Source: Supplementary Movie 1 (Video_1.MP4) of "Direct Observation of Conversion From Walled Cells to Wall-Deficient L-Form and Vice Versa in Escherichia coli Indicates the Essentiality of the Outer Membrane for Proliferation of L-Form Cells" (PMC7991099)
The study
The authors film Escherichia coli in a microfluidic device while cell wall (peptidoglycan) synthesis is blocked by antibiotics in hypertonic, sucrose- and magnesium-containing medium (NB/MSM). They study the wall-deficient state called the L-form and what the outer membrane does in it.

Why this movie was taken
It is part of the basic description of the system. Wild-type cells (BW25113) are trapped under a ceiling of set height, and penicillin G (PenG), which inhibits the transpeptidase activity of penicillin-binding proteins, is present from time 0. Imaging is phase contrast with no fluorescent marker. Four panels: top left, anaerobic, 0.7 µm ceiling; top right, anaerobic, 1.1 µm; bottom left, aerobic, 0.7 µm; bottom right, aerobic, 1.1 µm. Anaerobic means air was replaced with N2. The repeated dark square-like structures are braces of the device, not cells. Frames are 10 min apart; the printed clock (h:min) runs from 00:00 to 12:00. Scale bar 5 µm (as given for Figure 1B).

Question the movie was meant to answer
What happens to the shape, size, division and survival of the cells during PenG treatment, and does it depend on ceiling height or on the presence of air?

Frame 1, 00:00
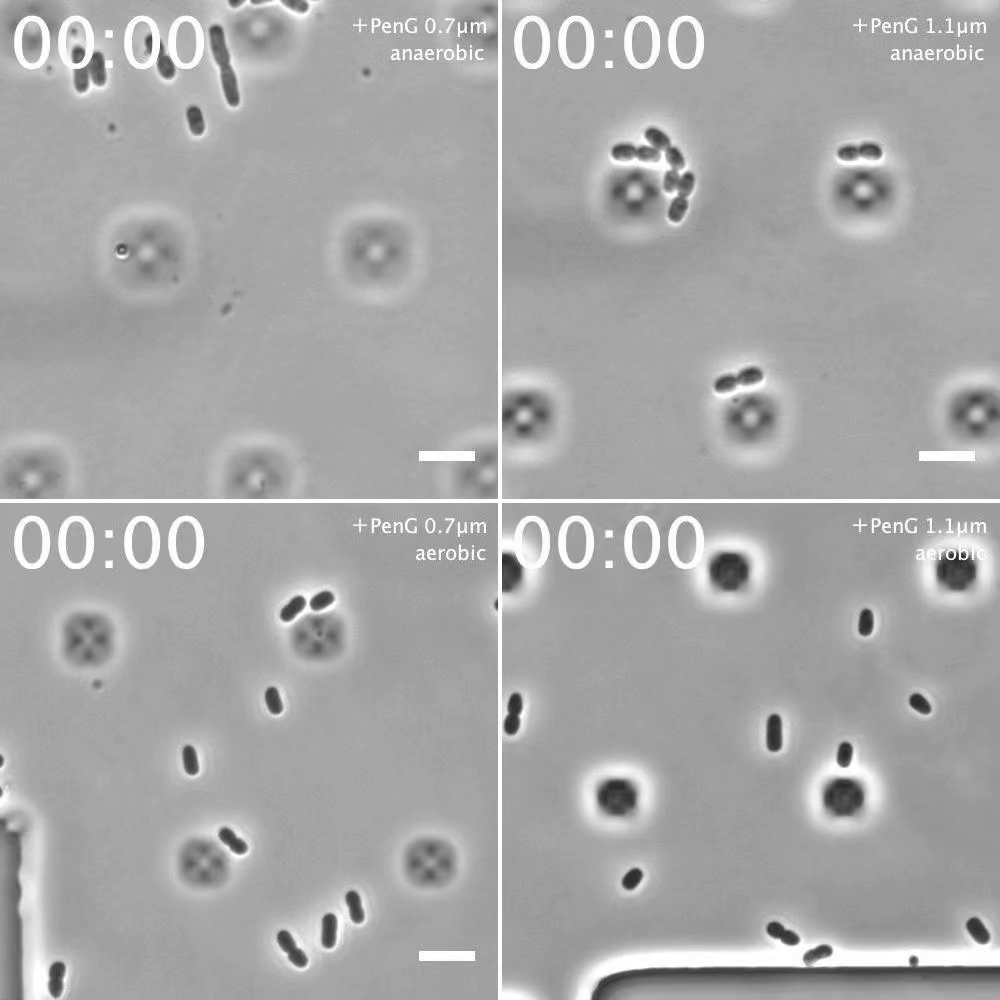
These E. coli cells still hold their shape with an intact peptidoglycan sacculus, a covalent mesh between the inner and outer membranes that carries turgor. In a growing cell, Rod-complex synthases insert new strands along the side wall, while the divisome, organised by FtsZ, builds the septum with PBP3. PenG acylates the transpeptidases of both machineries, so new strands go uncrosslinked while hydrolases keep cutting old ones. In ordinary medium that usually ends in lysis. Here sucrose lowers the osmotic pressure difference and magnesium stabilises the outer membrane, so cells might survive as wall-deficient L-forms.

The drug has only just arrived, and its effect is not yet visible: all four populations are short rods, mostly 2–3 µm long, evenly phase-dark and therefore full of dense cytoplasm, with no bulges or emptied ghosts. Many are constricted at midcell or sit as end-to-end pairs, so they were dividing when synthesis was blocked; one longer chain lies under the low anaerobic ceiling. The 0.7 µm ceiling is probably lower than a cell's natural width and should flatten it, whereas 1.1 µm leaves more room. Removing air tests whether respiration, perhaps through reactive oxygen species, decides which wall-less cells survive.

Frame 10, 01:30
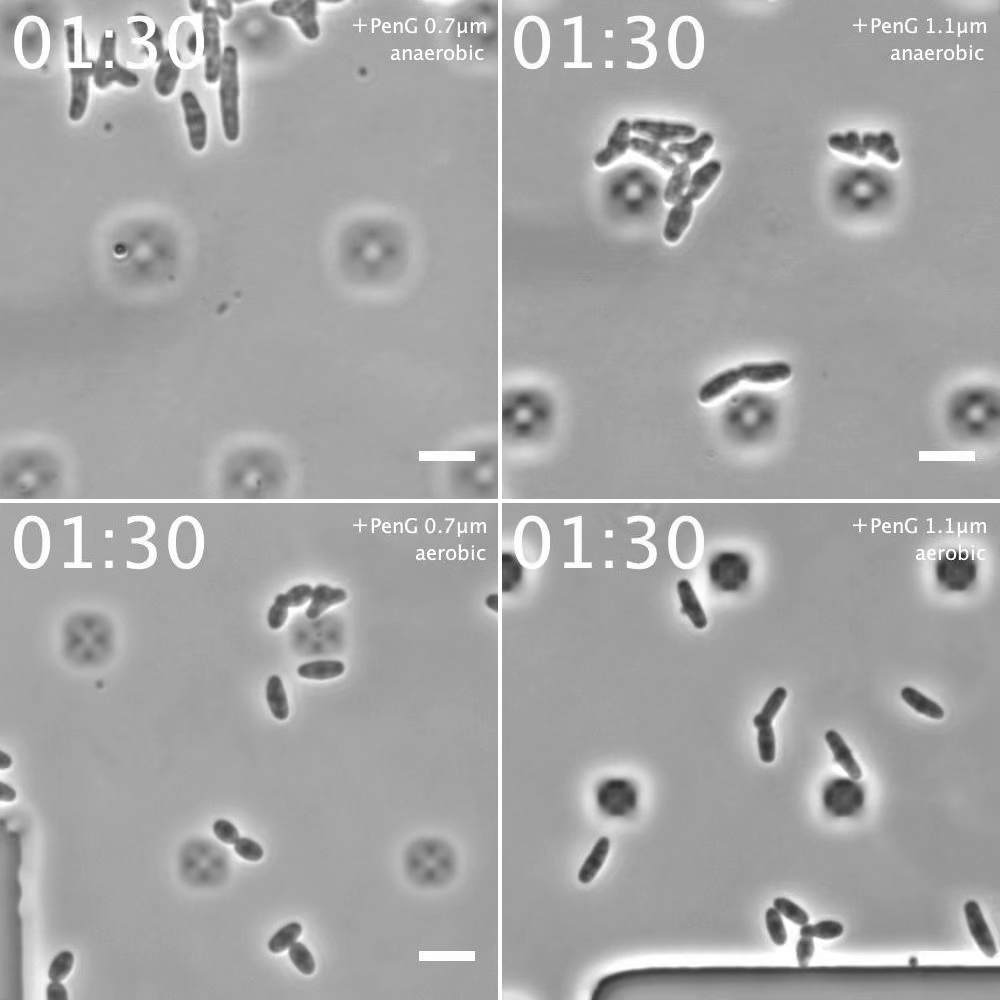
The cells keep growing while their wall machinery fails, so PenG has not stopped biomass synthesis but has uncoupled it from orderly wall building. Most cells that remain have lengthened, many to about twice their starting length, and stay phase-dark. They therefore still have retained cytoplasm, with no clear lysis. Cells missing from the aerobic fields probably drifted off, since no ghosts remain.

Nearly finished divisions can still end in separation: an aerobic pair under 1.1 µm, deeply constricted at the start, parts into two rods by 00:20, which probably needs hydrolases to split a septum that is already built. Younger constrictions fail. One rod in the same field, straight at the start, is pinched at midcell by 00:20, yet its halves elongate without parting, and between 01:20 and 01:30 it kinks and a small bulge appears at that site. FtsZ probably still directs synthesis and hydrolases there, but without crosslinking by PBP3 and its partners the new wall yields first. Cephalexin, which blocks PBP3, also makes E. coli bulge (PMC8372035). Anaerobic cells are also becoming lumpy or branched under both ceilings, so early wall failure needs neither air nor the taller space.

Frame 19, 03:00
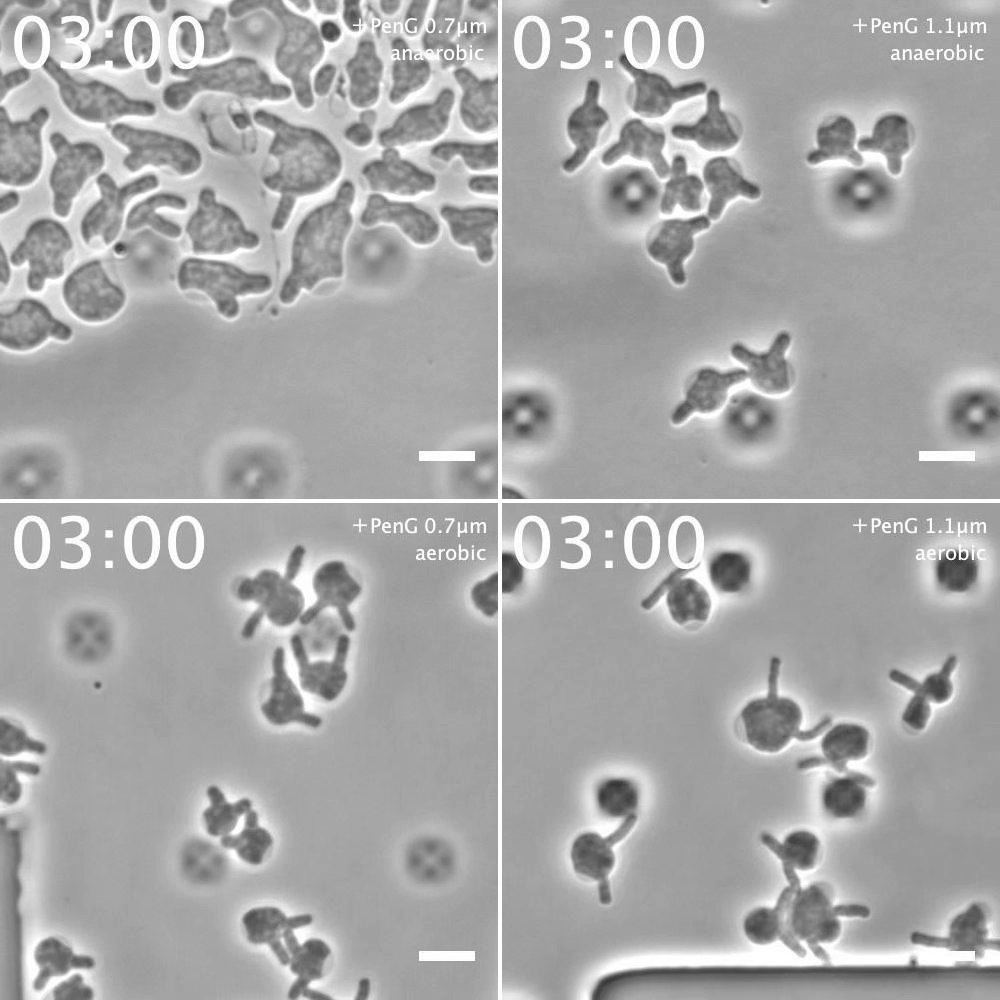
The cells are escaping their own walls: the midcell weak spot has opened in nearly every cell, and growth now goes into a wall-poor bulge. Under the tall aerobic ceiling, bulges appear from about 01:40 and swell into near-spheres up to roughly 5 µm wide, while the old rod halves persist as two straight arms. Those arms probably keep old, crosslinked peptidoglycan; they look narrower than the starting rods, as if turgor had fallen and the stretched wall had relaxed.

Pale crescents bounded by a thin outline on many bulges suggest that the outer membrane has lifted off the cytoplasmic membrane, widening the periplasm. Anaerobic cells under 0.7 µm spread into broad, irregular, paler bodies, consistent with flattening. Their advance into empty space reflects enlargement and crowding, not demonstrated division.

Survival is high but incomplete: in that panel one rod pales from 01:40, and emptied outlines later lie among dense cells. Bulging needs neither air nor height.

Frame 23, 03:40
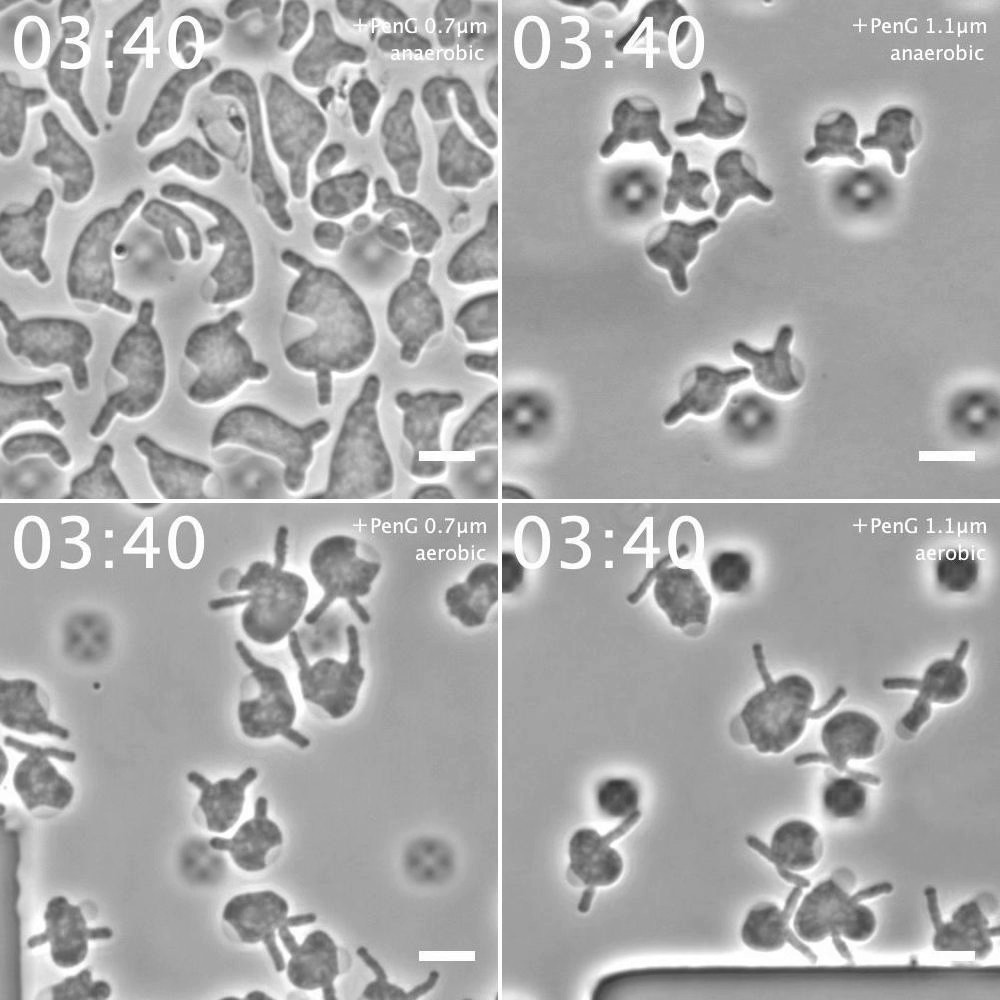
The wall-deficient cells keep making cytoplasm and envelope, but the two no longer fit each other. Aerobic bulges widen under both ceilings, some to 6–7 µm, while the old rod arms stay narrow, so expansion remains confined to the wall-poor surface. The anaerobic cells under 1.1 µm enlarge more slowly, their cytoplasm gaining roughly 10–30% in area within half an hour as pale caps appear on several. Those under 0.7 µm grow into broad sheets, one now about 8 µm wide, so lack of air alone cannot explain the slow growth.

In that large cell, a shallow pale rim deepens into a sharp notch: the cytoplasmic membrane folds inward while the outer membrane still spans the gap. Probably envelope is made faster than cytoplasm fills it, and low turgor no longer presses the membranes together.

The crowded population has spread across the open space, its cells bending around braces, which fits pushing or flow acting on soft bodies. Small dense bodies gather beside one brace, but their origin cannot be traced, so division remains undemonstrated. No clear new lysis appears.

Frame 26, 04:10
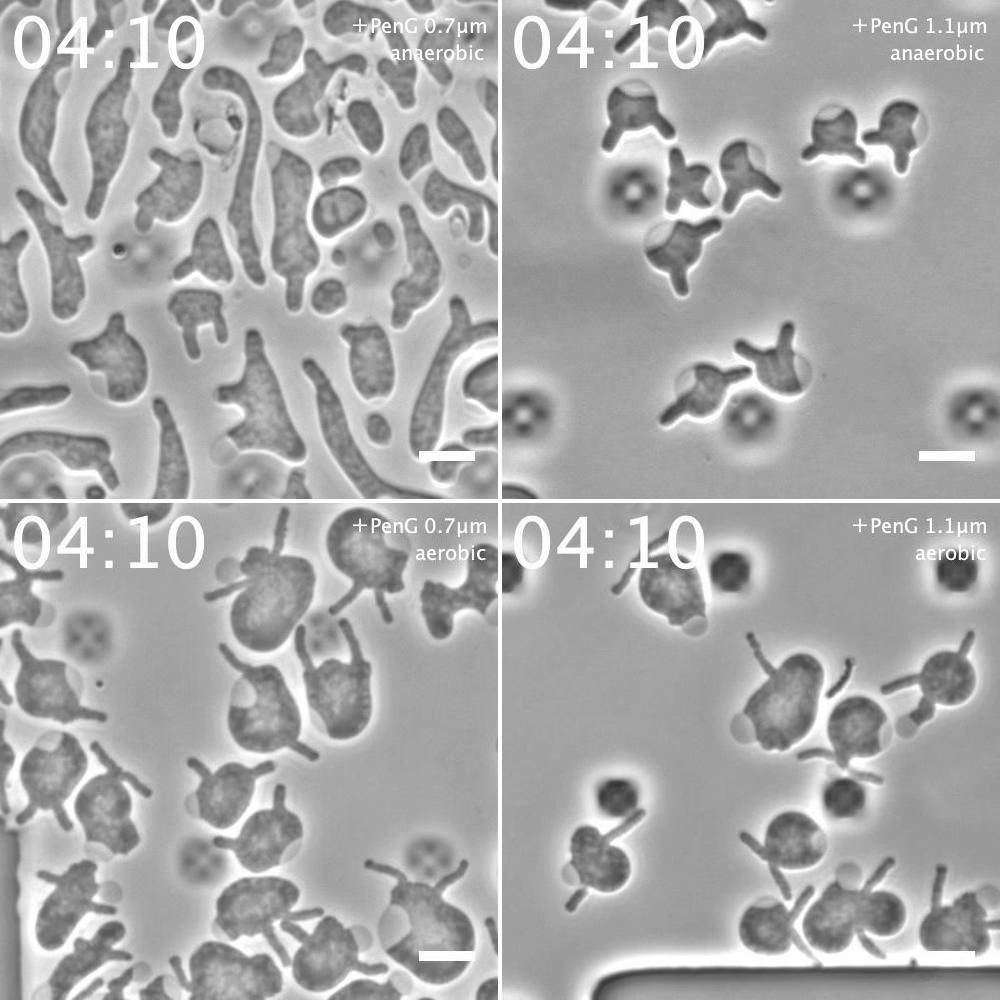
The cytoplasmic body and outer envelope keep uncoupling, and the mismatch does not require rapid body growth. Anaerobic cells under 1.1 µm enlarge only slowly, yet in several the pale cap widens over a flat or concave cytoplasmic edge, so their periplasm is probably expanding. Under 0.7 µm without air, the large cell's notch opens by 04:00 into a broad bay still spanned by a thin outline. That fits inward folding of the cytoplasmic membrane rather than division, and the cell then leaves view.

Aerobic bodies keep growing, several becoming smoother, while pale blebs bulge outward, probably outer membrane pushed off by periplasmic fluid. Under 1.1 µm one rod arm detaches yet stays phase-dark, so it probably resealed with cytoplasm inside; whether it can grow is unknown.

The crowded anaerobic cells are drawn out as they move past braces, so pushing or flow now shapes these soft cells. One oval cell shows a pale internal partition, possibly split cytoplasm within one envelope, but its halves have not parted.

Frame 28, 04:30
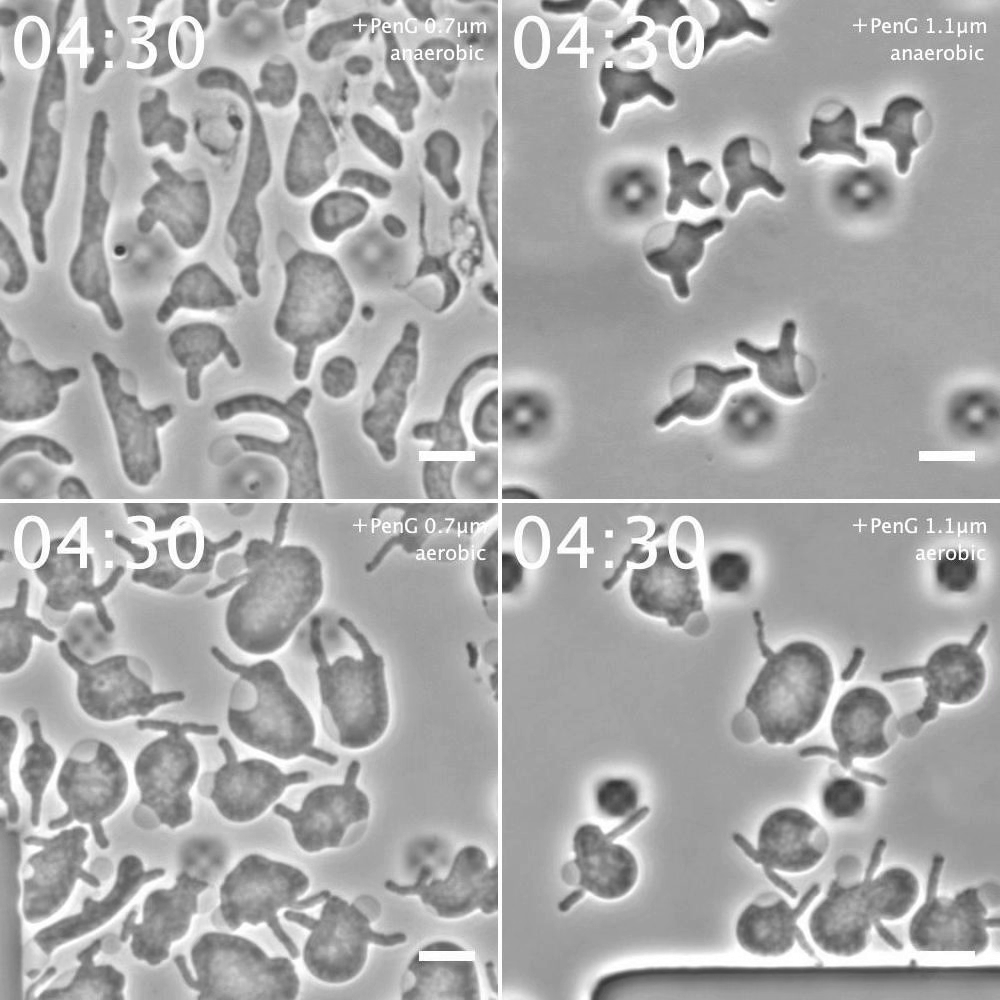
The soft cell bodies are now reshaping faster than they grow. Under 0.7 µm without air, one spindle-shaped cell widens from about 4 to 7 µm in 20 minutes while it shortens, leaving a pale membrane cap at its tip. Growth alone would not shorten it, so this is probably relaxation of a stretched body. Nearby, a branched cell is drawn into curved fingers beside a brace, probably bent by flow or pushing; its lobes stay joined, so this is not division.

A distorted cell beside a cluster of vesicles enters that field, trailing a thin strand and later showing a pale, emptied side. It is probably dying, so soft cells may tear or lyse. The oval cell's partition has become a pale patch, which weakens the earlier idea that its cytoplasm was splitting.

Aerobic bodies keep enlarging modestly. Anaerobic cells under 1.1 µm gain little cytoplasm, but their caps have grown into blebs about 3.4 µm across, so envelope or periplasmic fluid is still being added there. The detached rod arm has not grown and looks shorter, though tilting could explain that.

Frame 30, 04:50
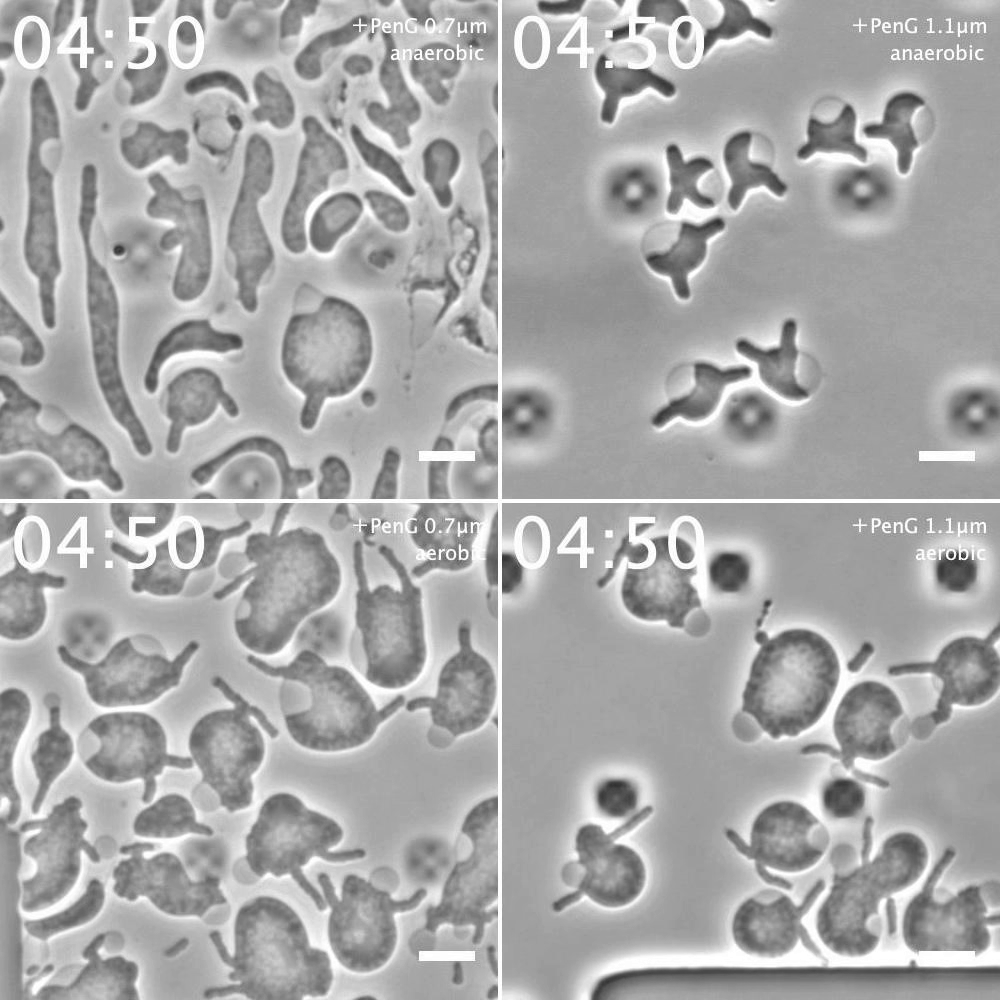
The wall-deficient cells are now coming apart by mechanical routes as well as growing. Under 0.7 µm without air, the long hooked cell parts between 04:30 and 04:40, leaving a small curved piece and a larger spindle, both still phase-dark. This is the clearest separation so far, assuming the hook was one continuous cell. It was bent beside a dead cell's remains, so drag probably thinned and pinched the soft body, without a need for FtsZ. The distorted cell beside the vesicles is now only strands and debris, confirming its death. The oval cell's pale patch enlarges until cytoplasm forms a rim around it, which suggests an internal vacuole, perhaps infolded periplasm. The rounding cell reaches about 8 µm.

Aerobic bodies still enlarge modestly. Under 1.1 µm, one old arm breaks up into beads while a lobed cell near the wall extends its lobe, still joined. Anaerobic cells under 1.1 µm gain little cytoplasm but stay dense, and their cytoplasmic edges turn more concave beneath the blebs, so the periplasm is still displacing the body.

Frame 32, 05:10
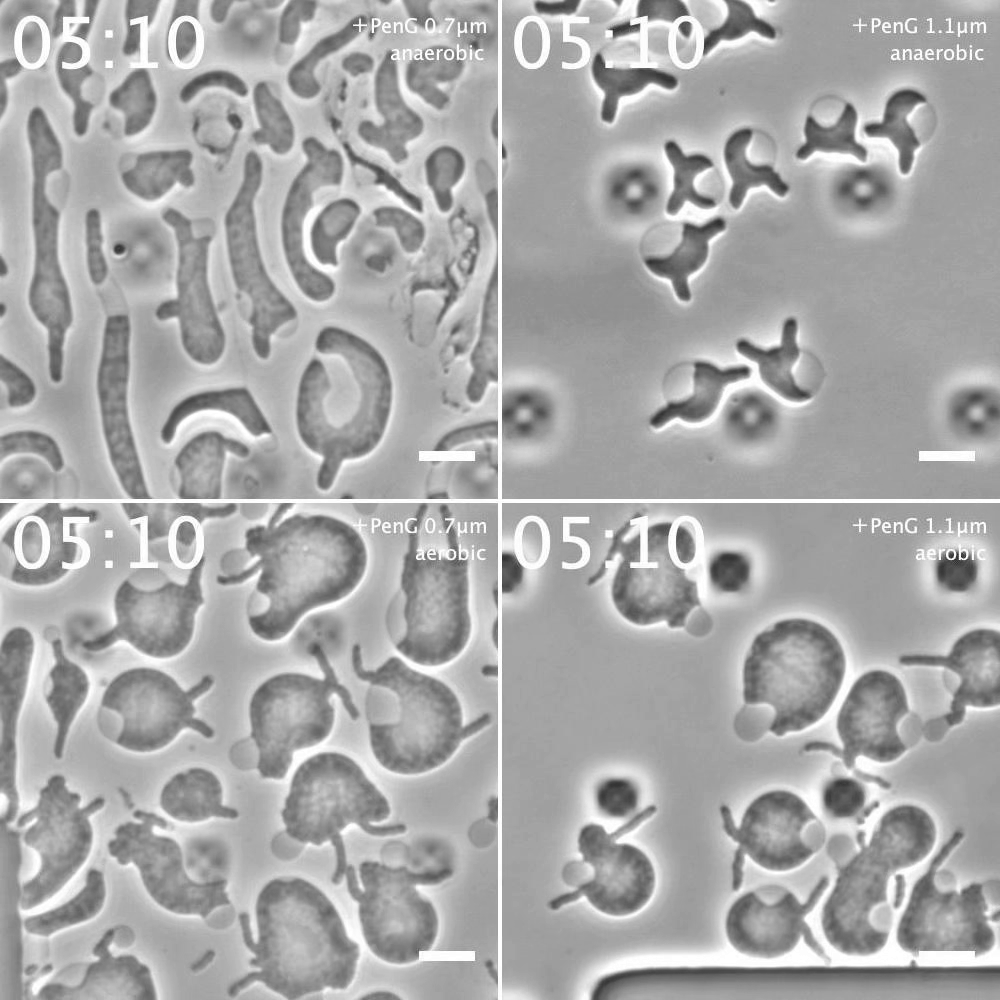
The cytoplasmic body can now divide or fold inside an outer membrane that stays continuous. Under 0.7 µm without air, the long filament separates by 05:00 into a thin, short piece and a broader one, joined across a pale gap by a faint tube, probably outer membrane. The gap persists at 05:10, so the cytoplasm has probably split without the whole cell dividing; tension from crowding or flow may have drawn it apart.

The 8 µm cell's outward cap becomes an inward bay by 05:00, then a deep cavity by 05:10, leaving its cytoplasm C-shaped. This supports the idea that infolded periplasm can look like a vacuole. A dense spindle beside the debris collapses to a thin strand, probably another death.

Aerobic bodies continue rounding and smoothing, and one bleb under 1.1 µm enlarges clearly. That cell loses its beaded arm while a second arm nearby beads, so the old arms fragment as the bodies survive. Anaerobic cells under 1.1 µm hold position but keep widening their blebs, and their cytoplasm curls toward a crescent around each one, a slower form of the same infolding.

